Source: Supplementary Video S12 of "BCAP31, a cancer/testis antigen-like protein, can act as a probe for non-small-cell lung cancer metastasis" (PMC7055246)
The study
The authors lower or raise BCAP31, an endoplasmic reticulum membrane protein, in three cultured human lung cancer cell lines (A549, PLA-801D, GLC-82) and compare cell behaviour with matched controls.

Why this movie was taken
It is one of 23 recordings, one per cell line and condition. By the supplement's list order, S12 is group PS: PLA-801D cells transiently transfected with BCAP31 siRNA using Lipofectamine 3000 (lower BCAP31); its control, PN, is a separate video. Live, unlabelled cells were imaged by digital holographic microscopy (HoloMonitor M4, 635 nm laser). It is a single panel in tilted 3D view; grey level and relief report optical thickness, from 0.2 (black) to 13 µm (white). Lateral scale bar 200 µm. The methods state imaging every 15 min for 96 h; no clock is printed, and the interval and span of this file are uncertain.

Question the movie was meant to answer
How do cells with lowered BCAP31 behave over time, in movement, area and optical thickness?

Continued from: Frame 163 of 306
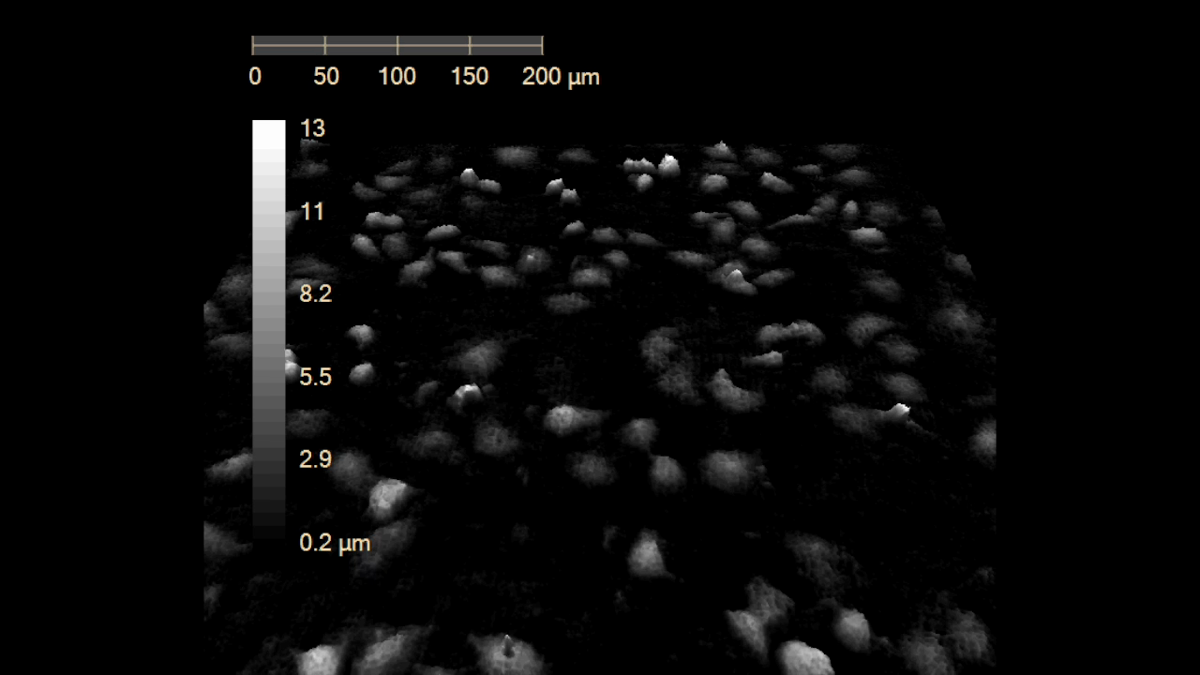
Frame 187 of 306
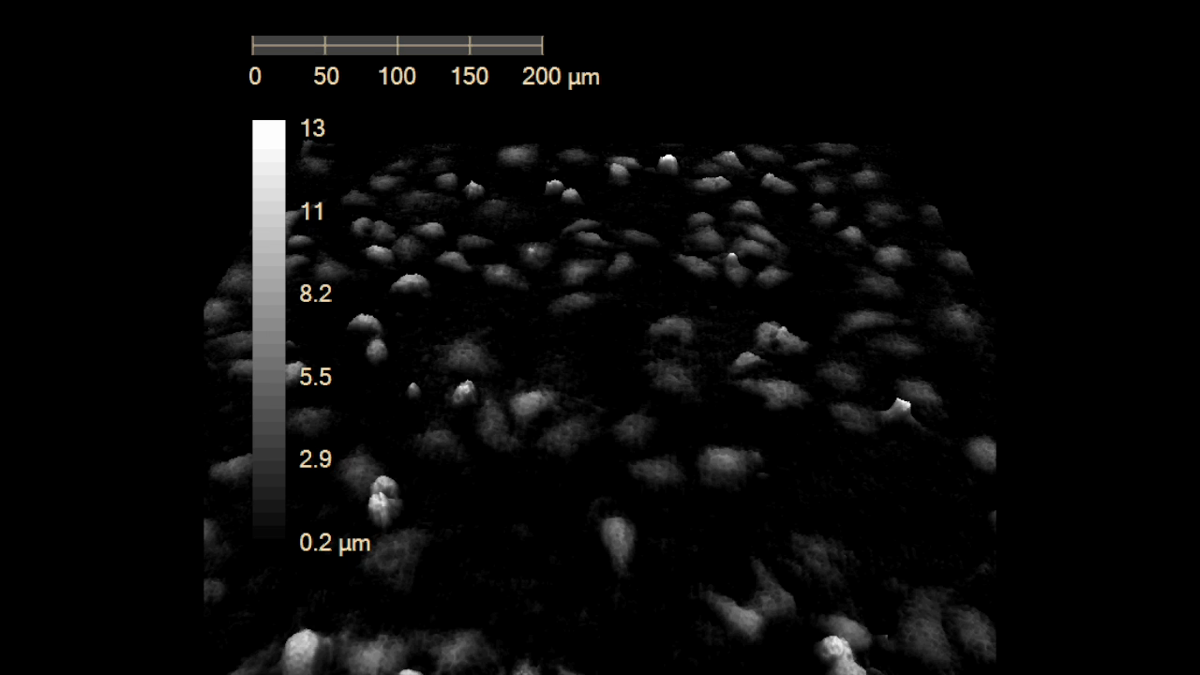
Another cell goes through mitosis. The thick, blunt triangular cell toward the viewer on the left draws in its corners, becomes compact and bright, elongates, then forms a waist between two tall lobes. This is the expected order for rounding, anaphase elongation and actomyosin ring constriction, though the lobes still touch.

A thick cell at the near edge on the right also draws up and lengthens. Much of its two-lobed look by the end comes from a slender neighbour that shortens into a dome against it, and the view cuts it off, so division is not shown there. The two joined lobes of the second division hold their shape beside it, each with its own pointed end.

Earlier daughters are settling: the central pair loses its strand and lies apart as low bodies, so the bridge has probably been cut or thinned below detection. The left-edge pair, which I called separated, draws close again, showing that its gap was not lasting.

Between them, a thick cell stretches into a low arc, then retracts to a compact body while a neighbour crawls in beside it.

Beside the peaked cell, a low cell gives way to a small, dense body that persists without respreading. Apoptotic shrinkage is possible, as is retraction. The peaked cell sharpens and blunts again in place.

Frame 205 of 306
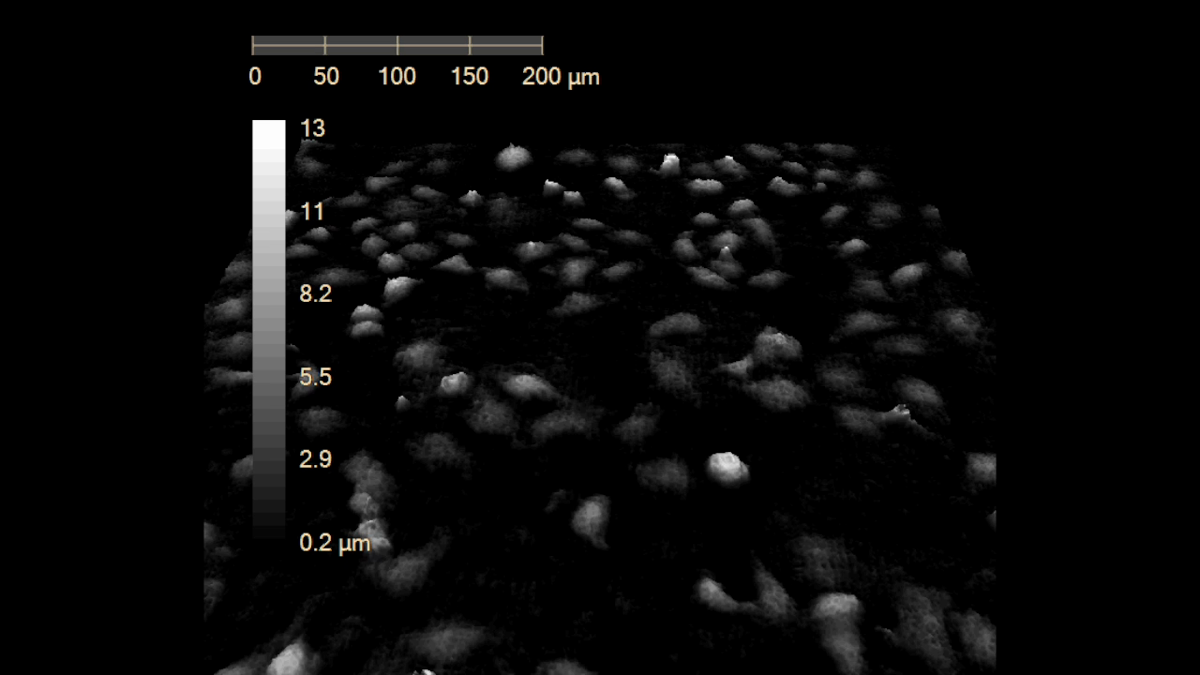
The pair toward the viewer on the left is leaving mitosis. Its two tall, touching lobes draw apart in line, and the remaining pieces sink as they lengthen the row beside a flat neighbour, as expected when cortical tension falls after furrowing. They still seem to touch, so abscission is unproven.

The second division is now resolving nearer the viewer: its two joined lobes pull apart, their junction thins to a strand, and one thickens into a knob. That fits daughters crawling apart while still bridged, and argues against one binucleate cell.

Right of centre, a broad cell keeps its outline for a while, then quickly becomes a compact, bright dome and stays that way. Mitotic rounding is likely, but it has not yet split. A distant cell at the back rounds and brightens similarly near the end.

The elongated cell nearer the centre shortens into a dome, shifts left, then tapers to a point, so its rounding was probably crawling-related retraction.

The right near-edge cell lowers into an elongated body as the neighbour that shortened against it rises over its end; two cells in contact explain this pair. The peaked cell lowers and starts to shift away from the viewer. The small dense body stays compact, still compatible with death. The left-edge daughters remain pressed together.

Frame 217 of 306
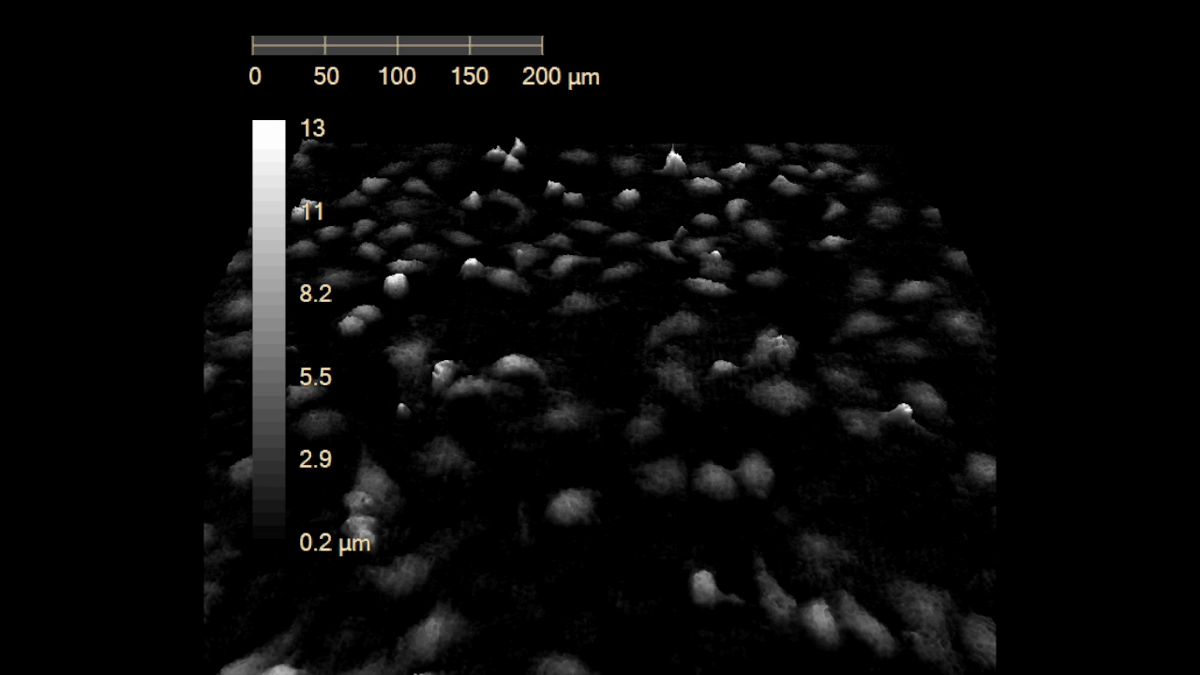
The bright dome right of centre was in mitosis: after two successive images as a compact dome it is two similar thick bodies in the next, which fits anaphase and actomyosin furrowing completed within one image interval. The daughters then sink and broaden, as expected when cortical tension falls, but still appear linked, so abscission is unproven.

The daughters of the second division lose their connection nearer the viewer, leaving a knob with a short tail beside a slender cell. Their strand probably broke or was cut as the two crawled apart, so cytokinesis there seems complete, about 18 images after the waist appeared. Migration of daughters can break such bridges in fibroblasts (PMC5823655).

The rounded cell at the back rises higher, then gives way to a lower cluster of about three peaks. Division is likely; a three-way split, blebbing or a phase error at that steep height could explain the odd count. A left-side cell near the touching daughters also rounds and brightens, perhaps entering mitosis.

The two cells that had met near the right edge move apart as elongated bodies, so they were neighbours and not daughters. The tapered cell draws in its point and becomes a rounded dome, again compatible with retraction.

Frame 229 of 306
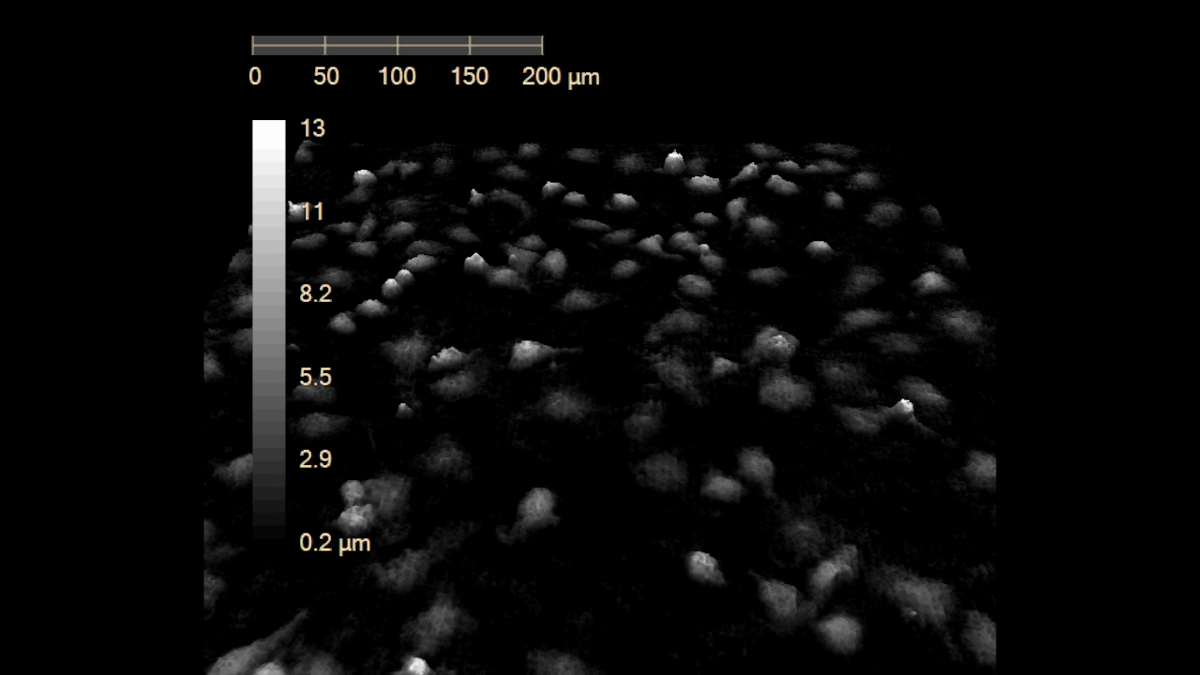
The bright left-side cell was indeed in mitosis: its tall dome acquires a notch, then becomes two round, still-thick bodies in line, as expected when the actomyosin ring cleaves a rounded cell. The older daughters beside it, long pressed together, now part with a visible gap, so they have probably finished cytokinesis, although an earlier pair closed again. The daughters right of centre also lose their visible link and stay close.

The three-peaked group at the back is replaced by scattered low cells. That favours division and respreading over sustained blebbing, but leaves the daughter count unresolved.

Migration continues alongside. The peaked cell lowers, widens and travels away from the viewer, past the flat cell beside it, by more than half a cell diameter in this interval alone and well beyond the shared drift. A cell that crawls is attached and alive, which settles my doubt about its fate. The arched cell left of centre gathers into a thick body with a thin tail, probably by myosin-driven retraction of a weakly anchored edge. The rounded dome nearer the viewer elongates and shifts left, resuming its crawl, while the knob there absorbs its tail. The small dense body persists without respreading, its fate still open.

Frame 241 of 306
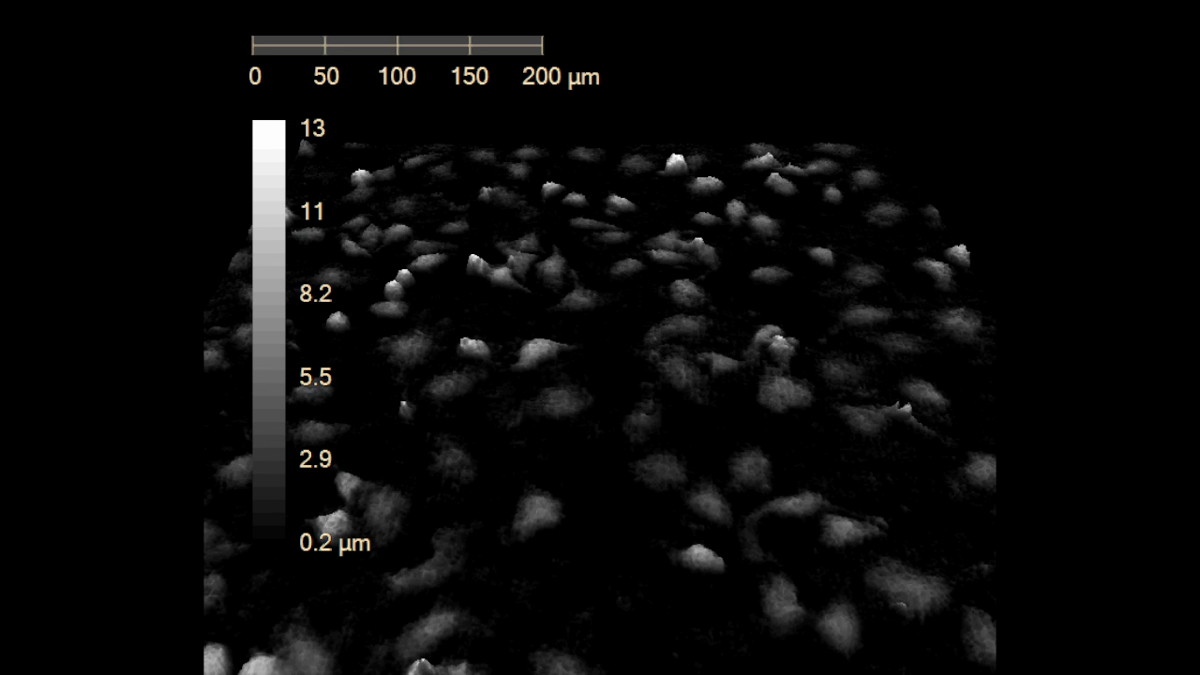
Adhesion and contractility are reshaping single cells strongly here, with no new cleavage that I can confirm. Toward the viewer on the right, a very flat, faint cell gathers into a thicker body with a long trailing process, then bows into an arch with a thin arm at each end. The arms are probably still anchored while myosin tension curves the free edge between them. Its thick neighbour first spreads broad, then compacts as it moves in beside one arm and away from its former companion.

On the left, the older daughters diverge: one rounds up and the other flattens and shifts toward the newer pair, which remains thick. The touching round pair nearer the viewer becomes angular and starts to part, consistent with renewed adhesion.

The bright knob beside a flat cell on the right abruptly drops to two small spikes; detachment, blebbing or a phase error at that steep height could each explain this. A far-right cell becomes taller, possibly entering mitosis.

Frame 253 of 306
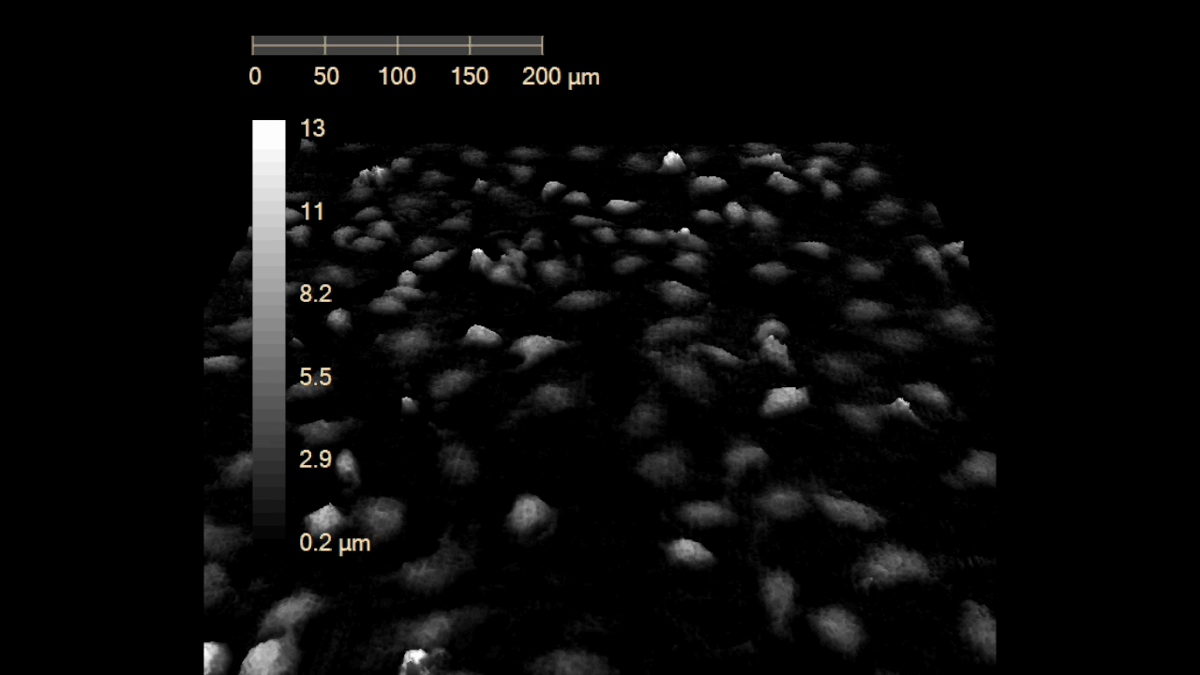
The arched cell on the right releases its anchors: it loses both thin arms, passes through a low lens shape and ends as a compact but still low oval. This supports my view that tension between held ends curved it. Since it does not grow thicker, this looks like tail and edge retraction rather than mitotic rounding.

The flat cell behind it does thicken, first becoming blocky, then small and bright. Mitotic entry is likely, but adhesion release alone would look similar until it splits. Near the viewer, a triangular cell also draws into a round dome with a faint low rim, perhaps a remnant of its spread edge.

The newest left-side daughters sink while remaining close together, consistent with falling cortical tension and respreading. The spiked body on the right merges into one peak on a tapered base, which weakens detachment. The tall far-right cell becomes lower and irregular, so mitotic entry there is less likely. The small dense body persists.

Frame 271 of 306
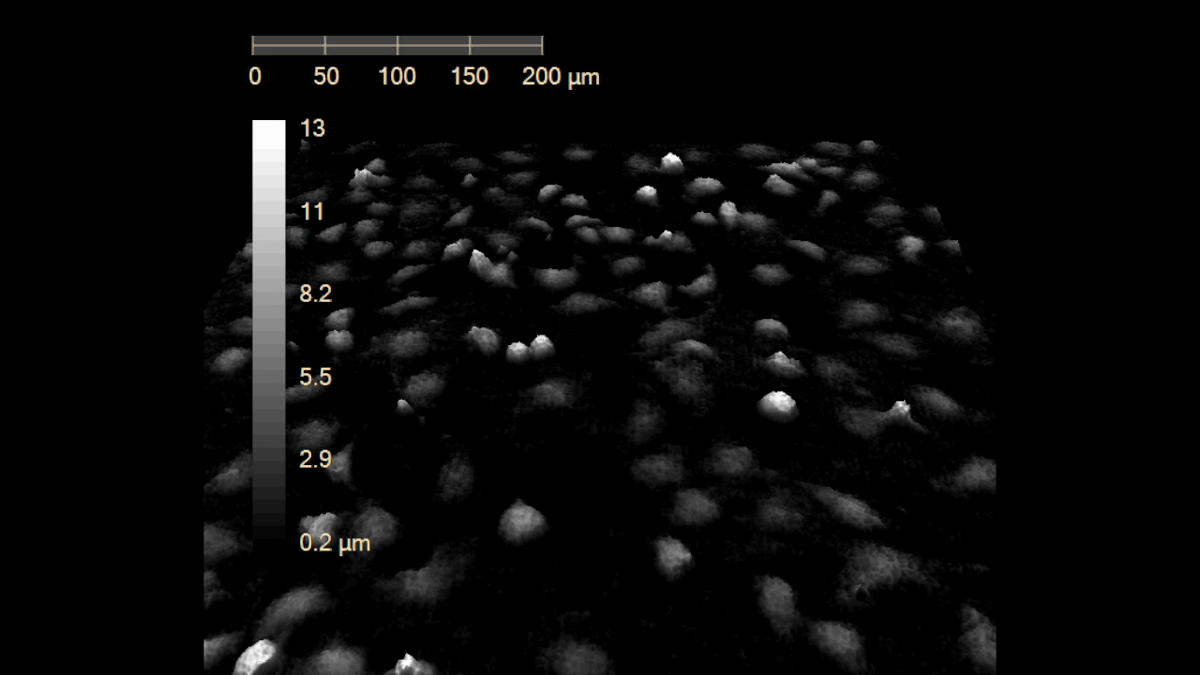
Mitosis continues in the knockdown dish, here followed from spread cell to cleavage. A winged cell left of centre pulls in its tapered edges and becomes a tall, bright sphere: its peak rises from about 7.5 to nearly 13 µm while its outline loses roughly 30% of its area. It holds that form for two successive images, then by the next is two small, still-thick bodies that touch. The rounded phase fits spindle assembly and chromosome alignment, and the split fits actomyosin ring constriction; abscission is not yet shown.

The thick, blocky cell right of centre first lengthens toward one side, then rounds into a bright dome and stays whole. An elongated cell at the back also compacts and stays bright. Both are probably entering mitosis, though retraction is not excluded. Behind the blocky cell, two overlapping cells move apart.

The round dome near the viewer loses its rim but dims without splitting, which makes simple retraction more likely there. On the far left, one body gives way to two, either daughters or a neighbour moving in. The small dense body and the spiked cell persist.

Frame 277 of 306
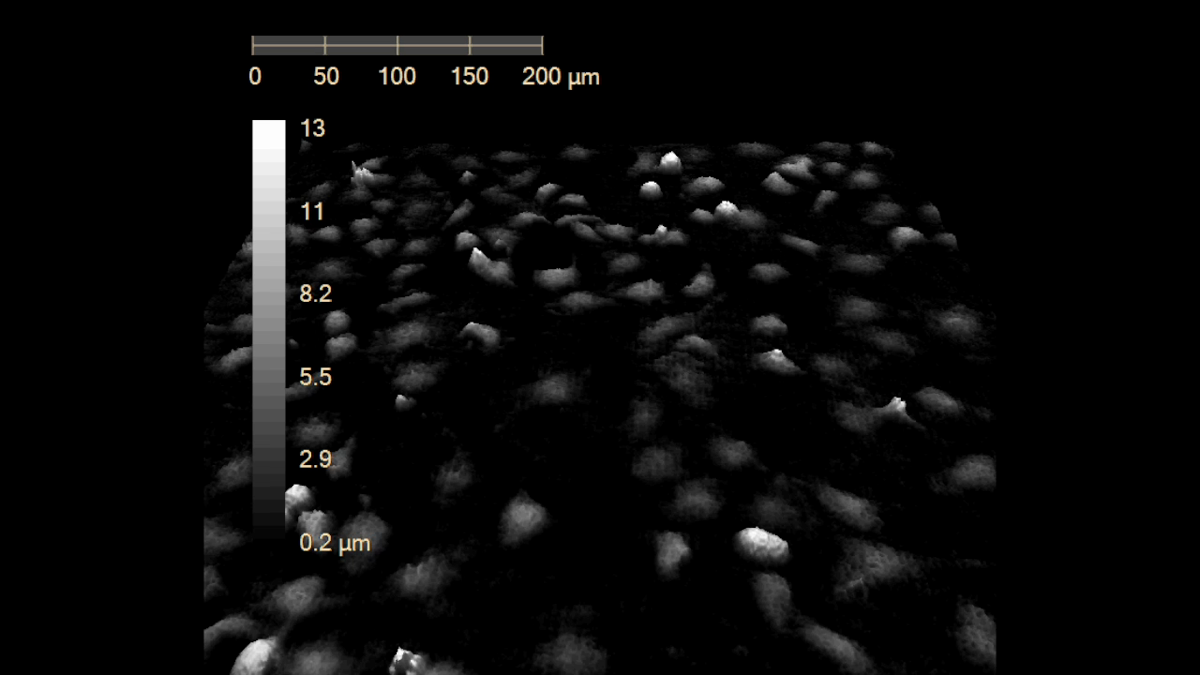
Two of the most rounded groups have probably lost their hold on the dish, while most spread cells stay close to where they were. The newly divided pair left of centre is gone from its place by the next image, leaving no low, respreading daughters there. The bright dome right of centre also vanishes, and a thick oval cell appears toward the viewer on ground that was empty. The two are alike in peak thickness, about 12 µm, and in summed thickness to within roughly a fifth, so they are probably the same cell. It would then have been carried, not crawled, since it crossed about three and a half of its own diameters while its neighbours barely moved. In other cultures, mitotic cells do not strengthen their integrin adhesions to the matrix as interphase cells do (PMC10104879), so fluid motion could dislodge them. Two losses in one interval suggest a shared disturbance such as that. Dying cells also detach.

The pair's fate, and so its abscission, can no longer be followed. A thick body that newly appears at the left, next to one already there, could be a displaced cell.

The dimmed dome near the viewer becomes angular, probably respreading, which supports retraction over mitosis. The rounded back cell stays whole.

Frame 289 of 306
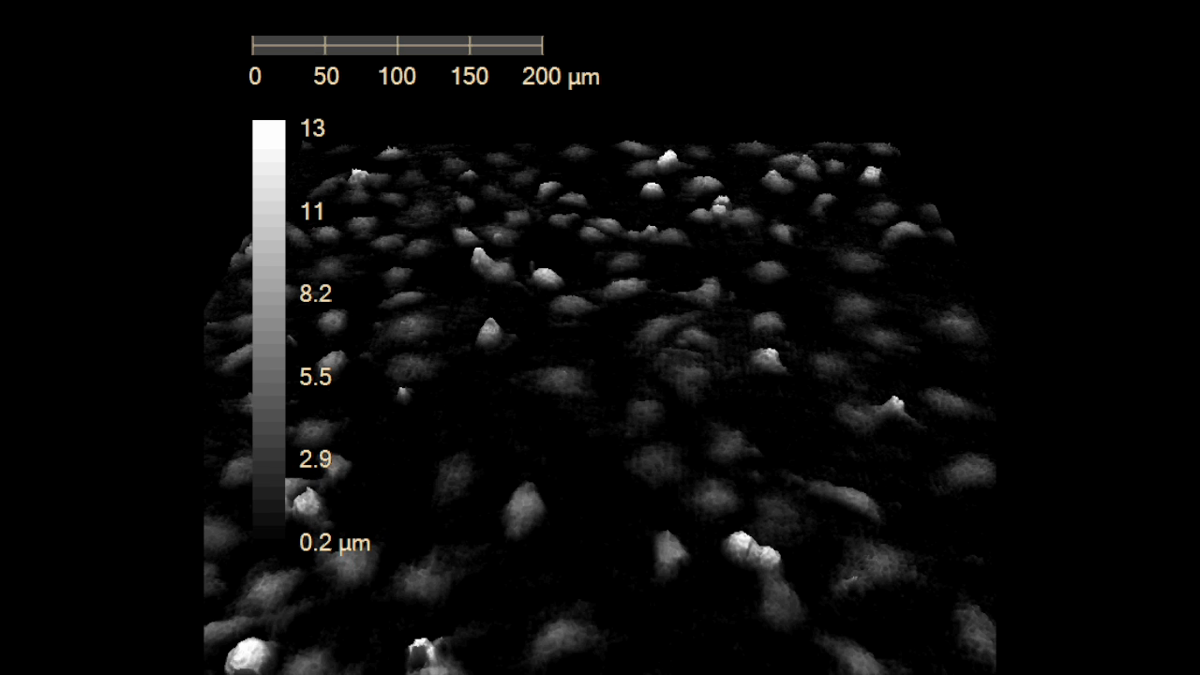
The thick oval cell that appeared suddenly toward the viewer on the right was in mitosis: it gains a cleft and becomes two similar, still-thick lobes, which then stay in contact. This fits actomyosin ring constriction and supports, without proving, that it was the displaced bright dome, loosely held because it had rounded rather than because it was dying. Having stopped moving, it has probably regained some hold; abscission is not yet shown.

Elsewhere, contractility reshapes cells without cleavage. The long-followed peaked cell left of centre, recently a crescent, draws in its arm and rises to a sharp dome again, so its peak comes and goes as it crawls and is no sign of death. A broader cell behind it also compacts and brightens; retraction and mitotic entry both remain possible there. The dimmed dome nearer the viewer, now angular, narrows into a teardrop, while a flat cell on the right lengthens into a slender arc, probably polarising. Two touching round cells at the left part, one elongating first, consistent with renewed adhesion. The small dense body still does not respread.

